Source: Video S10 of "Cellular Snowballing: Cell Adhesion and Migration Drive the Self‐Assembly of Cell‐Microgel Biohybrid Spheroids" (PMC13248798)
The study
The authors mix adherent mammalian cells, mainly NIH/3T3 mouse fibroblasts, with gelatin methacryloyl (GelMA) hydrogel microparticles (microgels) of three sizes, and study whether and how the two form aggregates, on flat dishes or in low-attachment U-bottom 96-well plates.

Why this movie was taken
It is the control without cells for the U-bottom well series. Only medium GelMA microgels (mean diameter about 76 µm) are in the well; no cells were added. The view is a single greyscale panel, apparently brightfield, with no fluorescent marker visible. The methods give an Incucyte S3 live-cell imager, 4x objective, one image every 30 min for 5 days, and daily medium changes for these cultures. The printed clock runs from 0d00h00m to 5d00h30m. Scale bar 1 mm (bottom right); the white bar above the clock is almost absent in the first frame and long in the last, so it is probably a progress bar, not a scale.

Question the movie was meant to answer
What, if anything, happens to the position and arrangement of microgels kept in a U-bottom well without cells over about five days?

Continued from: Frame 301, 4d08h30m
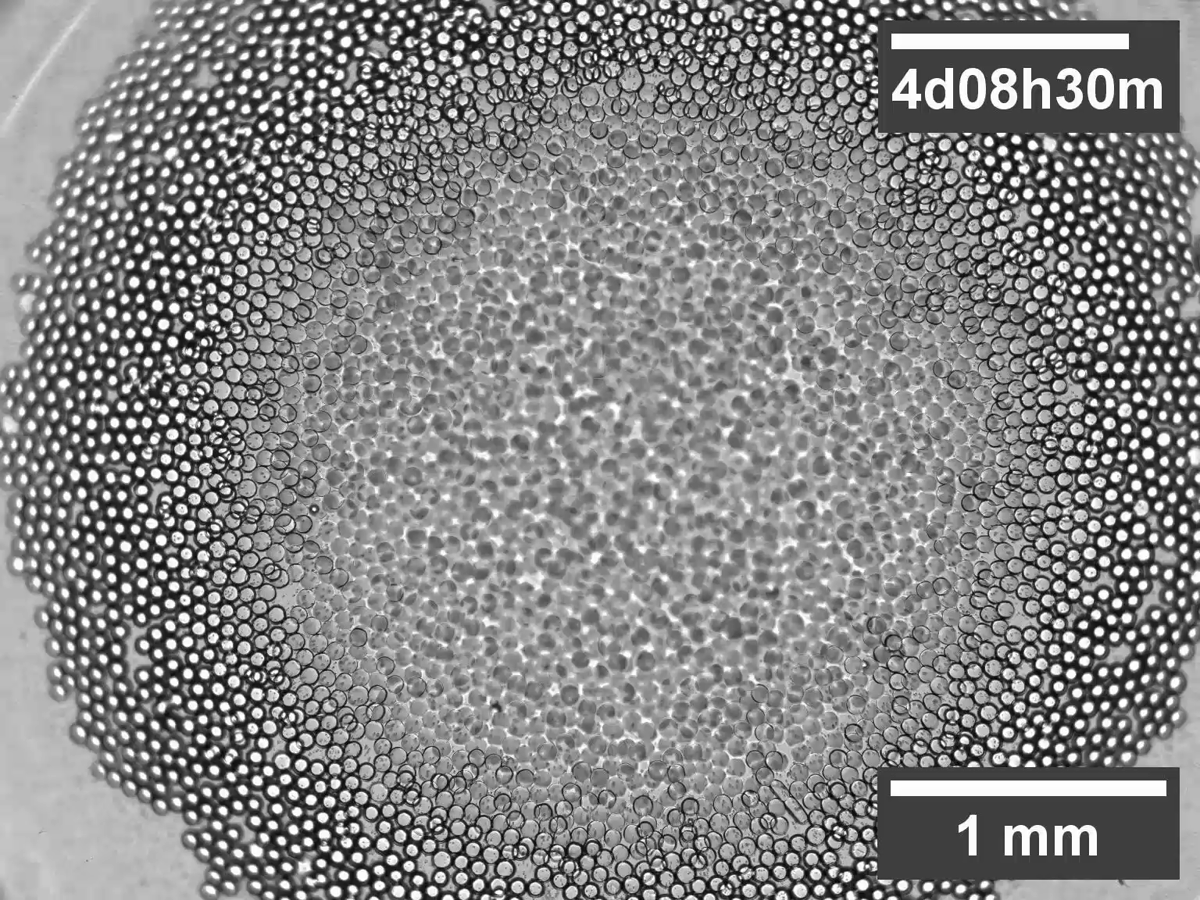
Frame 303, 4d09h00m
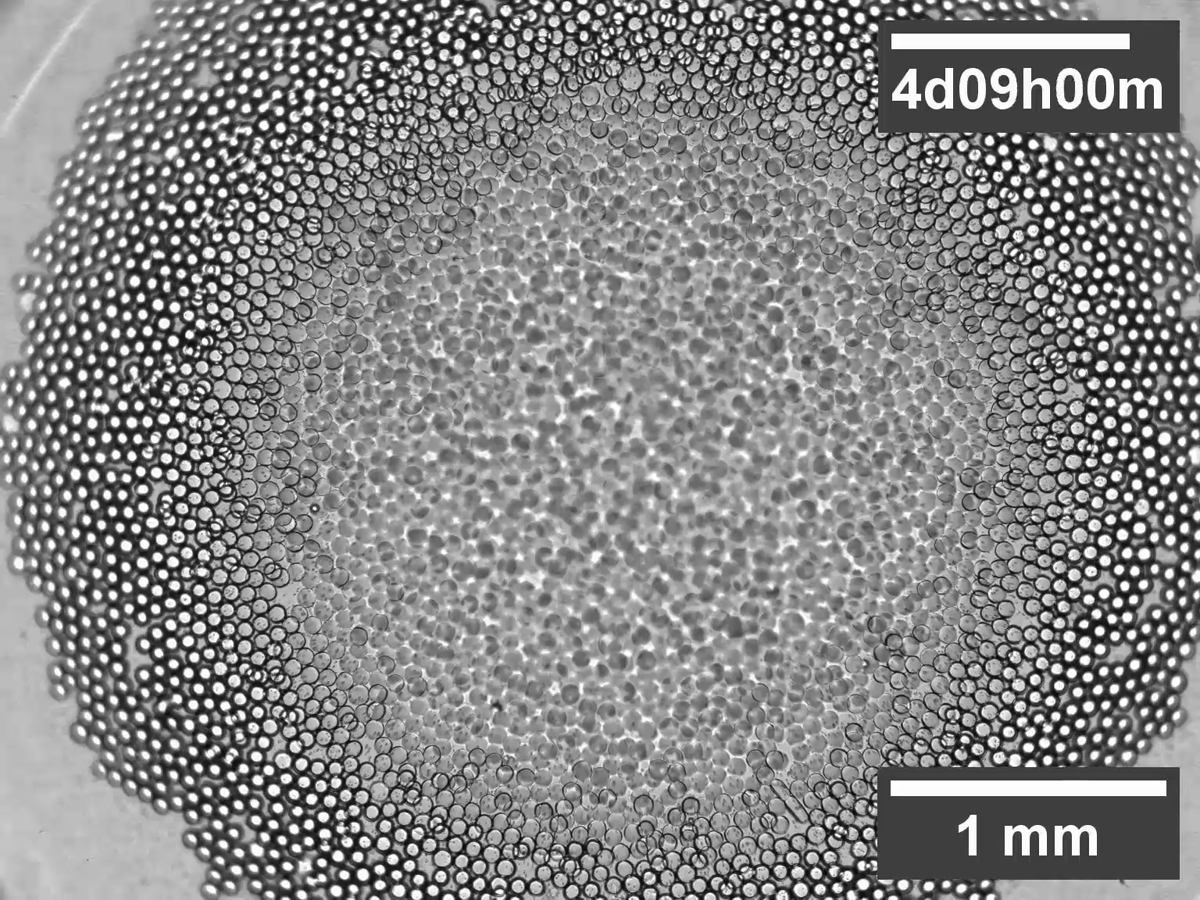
The microgel bed stays jammed for this half hour, with no visible gathering or slippage. On the right slope, the vacancies stay open and overlapping spheres along the edge of the bottom zone keep the same partners, so contact and friction probably still balance gravity. In the small disturbed patch, the darker overlapping spheres stay where they were. Any difference is too slight to count as another nudge, and this interval does not help separate stray contaminating cells from gas release as the cause.

The slope microgels keep their small bright centres, their outlines and their spacing, and the fine specks on and between them also stay as they were. After 105 hours, the spheres remain round and separate, and the bed as a whole shows nothing like the compaction that cell traction could produce.

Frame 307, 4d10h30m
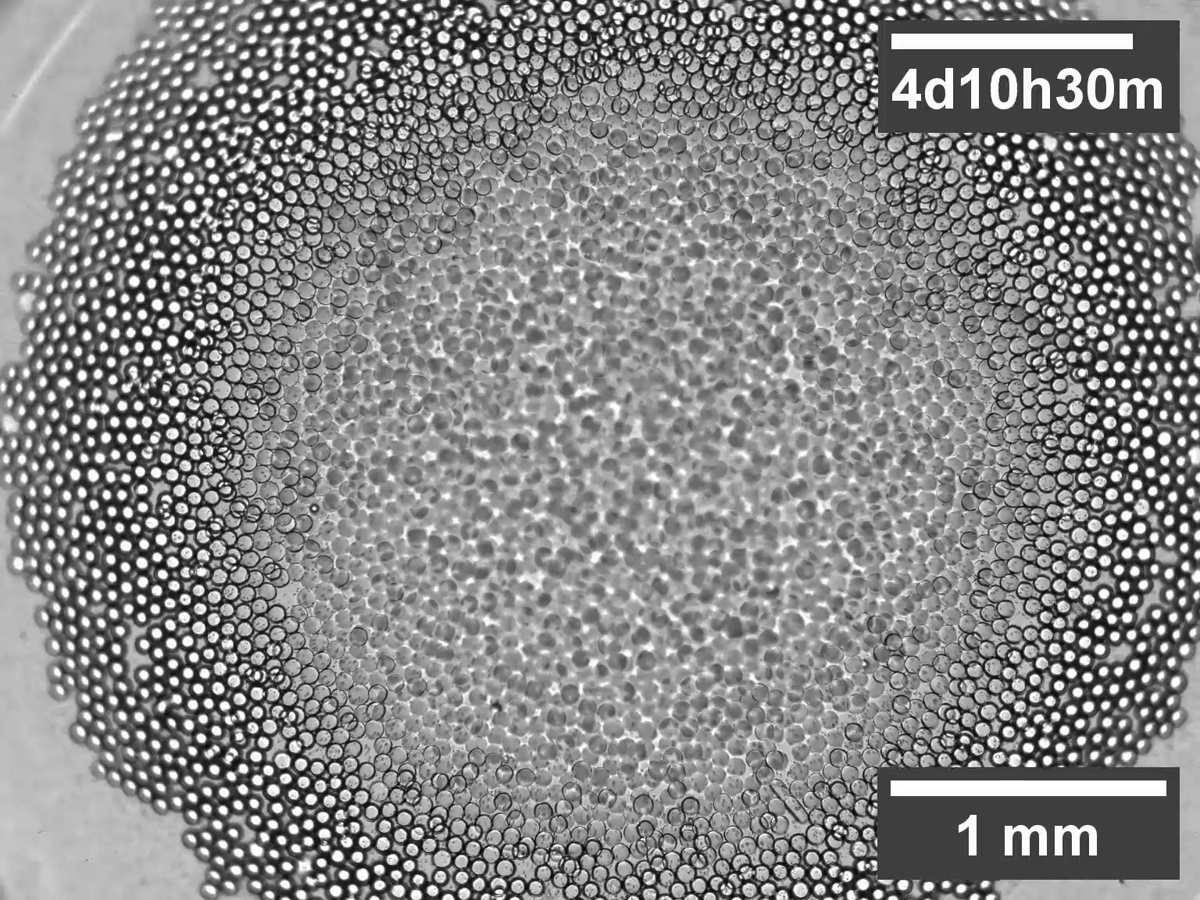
The microgel bed stays jammed for another 1.5 hours, reaching 106.5 hours with no passive gathering. On the right slope the vacancies stay open, overlapping spheres keep the same partners, and the outer margin holds its distance from the well wall. Contact and friction therefore probably still balance gravity, with no cells to bridge and pull the spheres.

The small disturbed patch at the upper-right edge of the bottom zone is also quiet: its darker overlapping spheres keep their arrangement, with differences no larger than those between scans. Whatever nudged them earlier seems to act in bouts rather than steadily. This pause does not distinguish stray contaminating cells from gas release.

The slope spheres differ slightly in brightness between scans while their outlines and spacing hold, so the crosslinked gelatin shows no visible swelling, erosion or fusion.

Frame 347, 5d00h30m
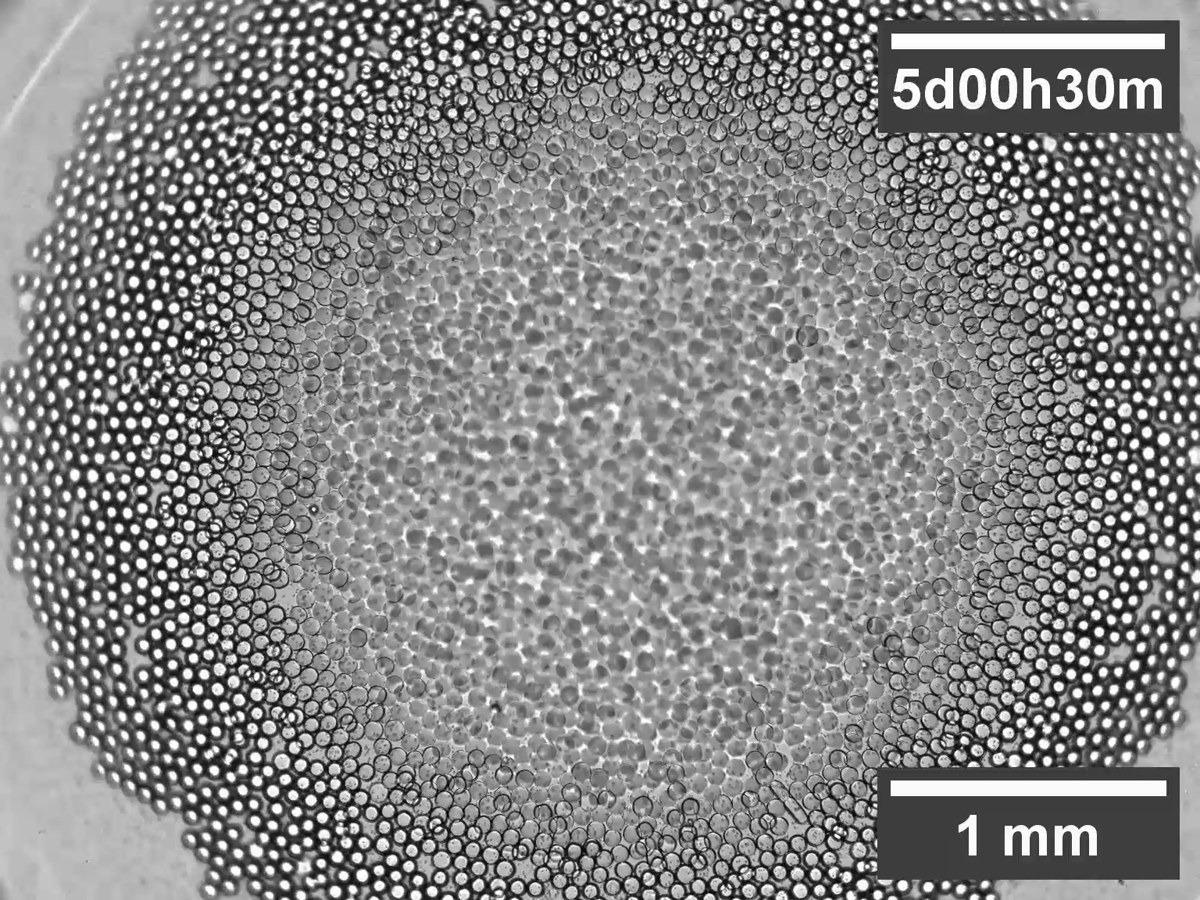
The microgel bed ends the recording jammed, and five days of gravity, contact and time have not gathered it into an aggregate. Its outer margin, the vacancies on both slopes and the overlapping pairs on the right slope still hold their places. The only clear bed-wide movement was the contraction of about 4% in the first hour; since 2.5 h the overall spacing has changed by less than 1%. The spheres remain round, separate and similar in size, as expected of a covalently crosslinked gelatin network with no cells pulling on it or digesting it. Fine specks still cover many slope spheres and the plastic between them, with little increase since 4d10h30m and no visible effect on the packing.

The small patch at the upper-right edge of the bottom zone has one more bout. Its dark cluster gives way by 4d13h00m to a paler group, and by 4d15h00m one outlined sphere sits beside a darker one. It then stays quiet to the end. A sphere has probably been lifted onto its neighbours again. Stray contaminating cells or gas release remain possible, but neither is visible, and after more than two and a half days the disturbance recruits no wider neighbourhood.

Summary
The system is a lifeless bed of crosslinked gelatin spheres in a non-adhesive bowl, where gravity pulls toward the bottom and contact and friction resist. At 0d00h00m the spheres line the bowl as a sheet, stacked at the bottom and mostly one layer deep on the slopes. Within about the first hour the whole sheet contracts nearly uniformly by about 4%: all its margins move inward and the spheres' outlines shrink by a similar amount, so the gel is probably losing a little water as it adjusts to the medium. Neighbours and vacancies are kept. The bed then stays jammed to 5d00h30m, with overall spacing steady to within 1%. There is one exception, a patch at the upper-right edge of the bottom zone. A few spheres there creep slowly on the second day, then rearrange in bouts from about 2d06h00m to 4d15h00m over a region that reaches about five spheres across. Fine dark specks build up on and between the slope spheres, faint before the third day and plain by 3d21h30m. The spheres stay round and separate, without later visible swelling or fusion. Repeated changes in the bright centres of slope spheres are probably optical.

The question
Without cells, the microgels contract briefly and then stay spread across the bowl; they do not gather into an aggregate. The movie answers this clearly for this one well. Comparing 0d00h00m with 1d01h00m shows the early inward shift, which earlier frames place in the first hour. Comparing 1d01h00m with 5d00h30m shows the same margin and slope vacancies. The exception is the small patch, visible at 3d21h30m and 5d00h30m. Gravity and time are therefore insufficient for bed-wide compaction here. In the study's companion well with fibroblasts and medium microgels, the bed pulls apart and inward within hours and is about 2 mm wide by five days. This movie alone cannot show that cells cause that compaction, or that the bed resists medium changes, because no exchange can be identified.

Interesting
1. The early movement is a contraction with nearly constant shape, not a slide to the bottom. I am confident of the closer spacing on all sides, less so of the cause: gel deswelling in warm, salty medium fits best, and in other work GelMA's mesh tightens as salt rises (PMC8161260). Measuring single isolated microgels through warming and medium exchange would test it. Analyses of cell-driven compaction should subtract this first-hour change.

2. A few spheres repeatedly shift, and some appear lifted, from about 2d06h00m. Stray contaminating cells or local gas release could do this. I am confident of the movement, but not its cause. Nuclear and actin staining, faster imaging and microbial culture would separate these possibilities.

3. Fine specks accumulate on slope spheres and bare plastic, and similar specks build up in the study's wells with cells, including one without gel. I am confident that they increase, but not what they are: precipitate, deposits on the plate or microbes. The spread across wells argues against gel fragments as the only source. Higher magnification, DNA staining and sterile medium-only wells would test it.

4. The slope packing keeps open vacancies for days, suggesting that friction or weak adhesion between gel surfaces supports it. I am confident that the vacancies persist, but less sure why. Tilting or gently shaking wells, and comparing lubricated or differently sized microgels, would measure the yield threshold that cell traction must exceed.

